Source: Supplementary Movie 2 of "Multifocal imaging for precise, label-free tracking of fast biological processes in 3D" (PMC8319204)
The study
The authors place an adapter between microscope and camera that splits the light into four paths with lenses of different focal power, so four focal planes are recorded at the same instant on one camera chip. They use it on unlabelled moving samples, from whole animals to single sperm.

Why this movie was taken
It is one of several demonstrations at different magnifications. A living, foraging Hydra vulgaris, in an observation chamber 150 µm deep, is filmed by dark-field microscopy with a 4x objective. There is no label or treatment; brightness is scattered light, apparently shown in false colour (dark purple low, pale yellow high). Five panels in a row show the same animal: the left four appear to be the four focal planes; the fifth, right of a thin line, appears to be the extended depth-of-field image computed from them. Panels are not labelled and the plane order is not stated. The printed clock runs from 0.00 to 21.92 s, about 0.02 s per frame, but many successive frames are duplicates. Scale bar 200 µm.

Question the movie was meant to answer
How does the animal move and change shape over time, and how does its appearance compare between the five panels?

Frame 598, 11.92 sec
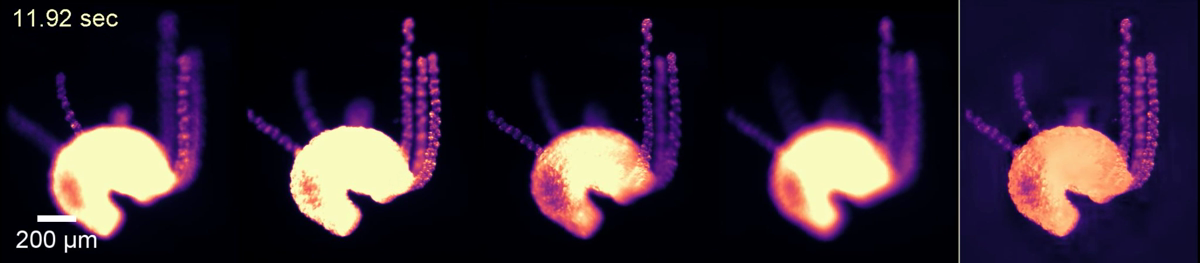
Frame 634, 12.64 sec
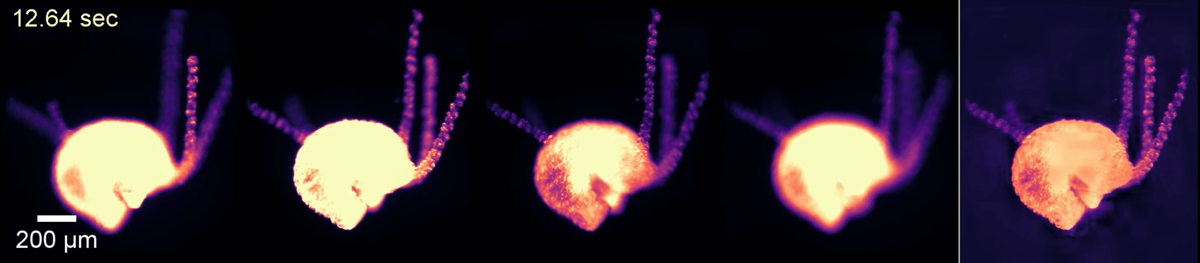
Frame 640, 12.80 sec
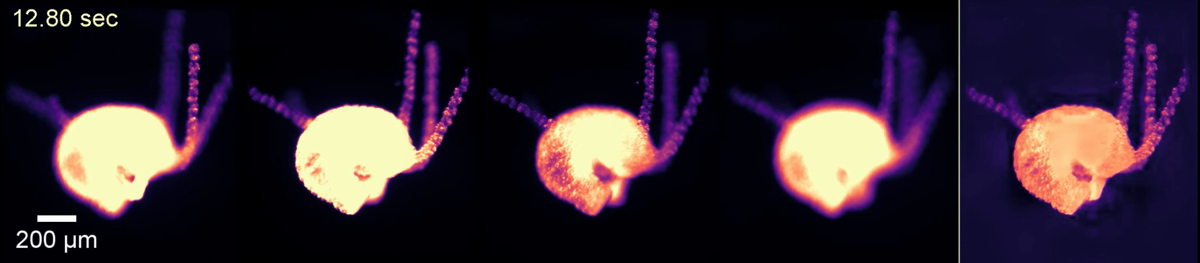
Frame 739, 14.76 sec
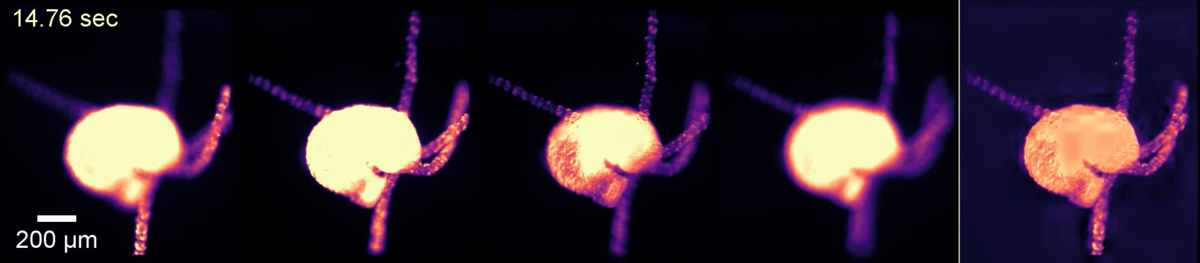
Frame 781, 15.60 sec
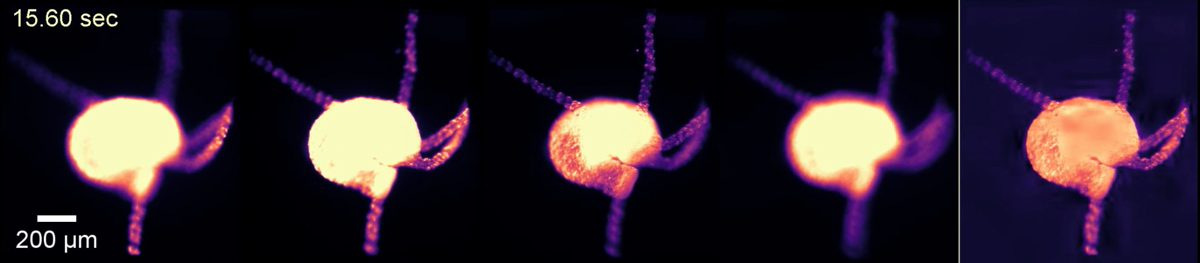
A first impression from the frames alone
Extension appears to start near the tentacle base while the far part stays thick. Seen: the projection is blunt and saturated at 12.6-13.1 s. By 13.76 s it has a thin, dimmer beaded part near the column and a broader, brighter far part, and by 14.4 s it is thin and beaded along the visible length. Established: tissue packs when longitudinal muscle processes shorten, and tentacles lengthen as these relax. Inference: relaxation may spread from base to tip, or the proximal part may yield first to pressure from the gut cavity. A travelling front of lengthening would say more about control than the length change alone. Alternatives are a tilted tentacle whose far part blurs wider, or unfolding.

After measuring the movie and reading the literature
Hydra tentacle swings out, with its tip blurred
A Hydra tentacle that seemed to lengthen from its base outward mostly looks that way because it slopes through the focal planes with a bent, blurred tip; the parts we could follow did not stretch in a base-to-tip order.

As a contracted Hydra tentacle lengthens, does its base give way first, with a front moving outward? Three tests that would settle this cannot be run here: the far part is saturated until about frame 685, its true 3D length is unknown, and muscle and pressure are unmeasured.

What is seen. After a body jolt at frames 627-641, a blunt, saturated projection swings out beside the notch. By frames 665-683 it has a dim neck and a bright, broad end; by 713-739 it is beaded. It advances at about 330 µm/s and its tip leaves the field near frame 683.

Why the end looks thick. The tentacle slopes through depth: base nearest plane 2, shaft in plane 1, tip beyond it. In 4 of 4 plane-1 frames from 677 to 683 the straight shaft is 11-13 px wide and only the bent end is wider. Plane 2 instead shows a strong, false widening from 12 to 21 px. The base is dim in plane 1 but bright in plane 2. A mild taper of 10-20% and a gradient of scattered light remain and go against a purely optical reading.

Is there a base-to-tip order? The far part is already losing light per length at frames 671-677, although uncurling could help. Two basal intervals stretch equally, 11-13%, from 675 to 689. Later, an interval far out levels off before a more basal one. A synthetic front passed through the same kind of tracing was recovered in nearly the right order. In another tentacle the outer end stretches about 20% and the inner intervals 5-6%. So 0 of 2 trackable tentacles show that order.

What speaks the other way. The most basal interval stops growing by frame 689-699 while others continue. I expected changing tilt to explain this, but the sharpest planes stay put to frame 731. A base-first finish in this one tentacle is therefore not excluded.

The source paper uses Hydra only to demonstrate its optics. The nearest paper opened, PMC5922975, classifies whole-animal behaviour; no strain along a tentacle was found in the passages read.

Judgement: the event is real, and its "thin base, thick tip" look comes mainly from focus, bend, saturation and the field edge. A travelling front is not supported; its cause is untested. A flat, unsaturated tentacle with its tip in view would decide it.

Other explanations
1. Base-to-tip relaxation. For: basal interval stops first; residual taper and light gradient; no gross tilt change seen at 689-731. Against: equal basal strains at 675-689; far part thinning by 671-677; later plateaus out of order; beads appear nearer the base first only as saturation clears. About 15%.

2. Basal tissue yields first to gut-cavity pressure. Same predicted images as rival 1; pressure is unmeasured. About 5%.

3. Unfolding or rotation with no lengthening. For: body jolt at frames 627-641 (frame difference rises from about 2 to 6.5), fast swing, bent tip. Against: several landmark intervals grow 18-50% between 699 and 731, with sharpest planes unchanged. About 10% as the whole story; likely a component.

4. Saturation and the field edge alone. They explain the featureless early shaft and the square end at 689-701, not the landmark separations. About 5% alone.

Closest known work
NEAREST OPENED: PMC5922975, which classifies Hydra behaviours including elongation and tentacle swaying and names individual tentacle movement. Same: tentacle motion as ordinary behaviour. Differs: no strain along one tentacle in the passages read. Left as new here: only bead-interval measurements in two tentacles, with no established front.

Others:
- PMC8144215 (opened): neurons at the tentacle base and neck fire earlier at body contraction onset. Body contraction, not tentacle lengthening; tentacle neuron line not made.
- PMC10942621 (opened): nerve net and muscle-process anatomy; no endodermal neurons in tentacles. No length dynamics in the passages read.
- PMC12440616 (opened): a peptide that contracts body and tentacles; whole-tentacle lengths.
- PMC7452734 (opened): only its reference list matched "tentacle" (Rushforth & Burke 1971 on isolated tentacles, not read).
- PMC10620692 (abstract only): squid tentacle model, a different animal.
No paper found reports base-first lengthening of a Hydra tentacle; only openly licensed titles and abstracts were searched.

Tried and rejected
- Changing tilt as the cause of the early basal plateau: tested by the plane 1/plane 2 sharpness ratio; no gross change from 689 to 731, so no longer claimed. Rows 235-243 at 683-701 are saturated or unreliable there.
- Row-by-row half-max width: confounded by the bend and foot lobe; replaced by local-disc diameter.
- Windowed velocity: before frame 689 it locks to the saturated edge or hits the ±1.25 limit; discarded. After 695 base (plane 2) and shaft (plane 1) gradients are mostly 0.002-0.005 per frame.
- Plane-4 light: mixed with foot blur. Plane-2 light: saturated; its profile near the tip hardly changes at 671-677 (for example 5,776 to 5,656 at 14 px back), unlike plane 3.
- Synthetic uniform stretch gave scattered half-times: the method can see a front but times individual small intervals poorly.
- Some traces switched landmarks (SD up to 3.6 px at 711-721, rows 191-200); not relied on.
- Third tentacle, upper, frames 589-613: spacing almost constant, and tracing fails in the jolt after 621.

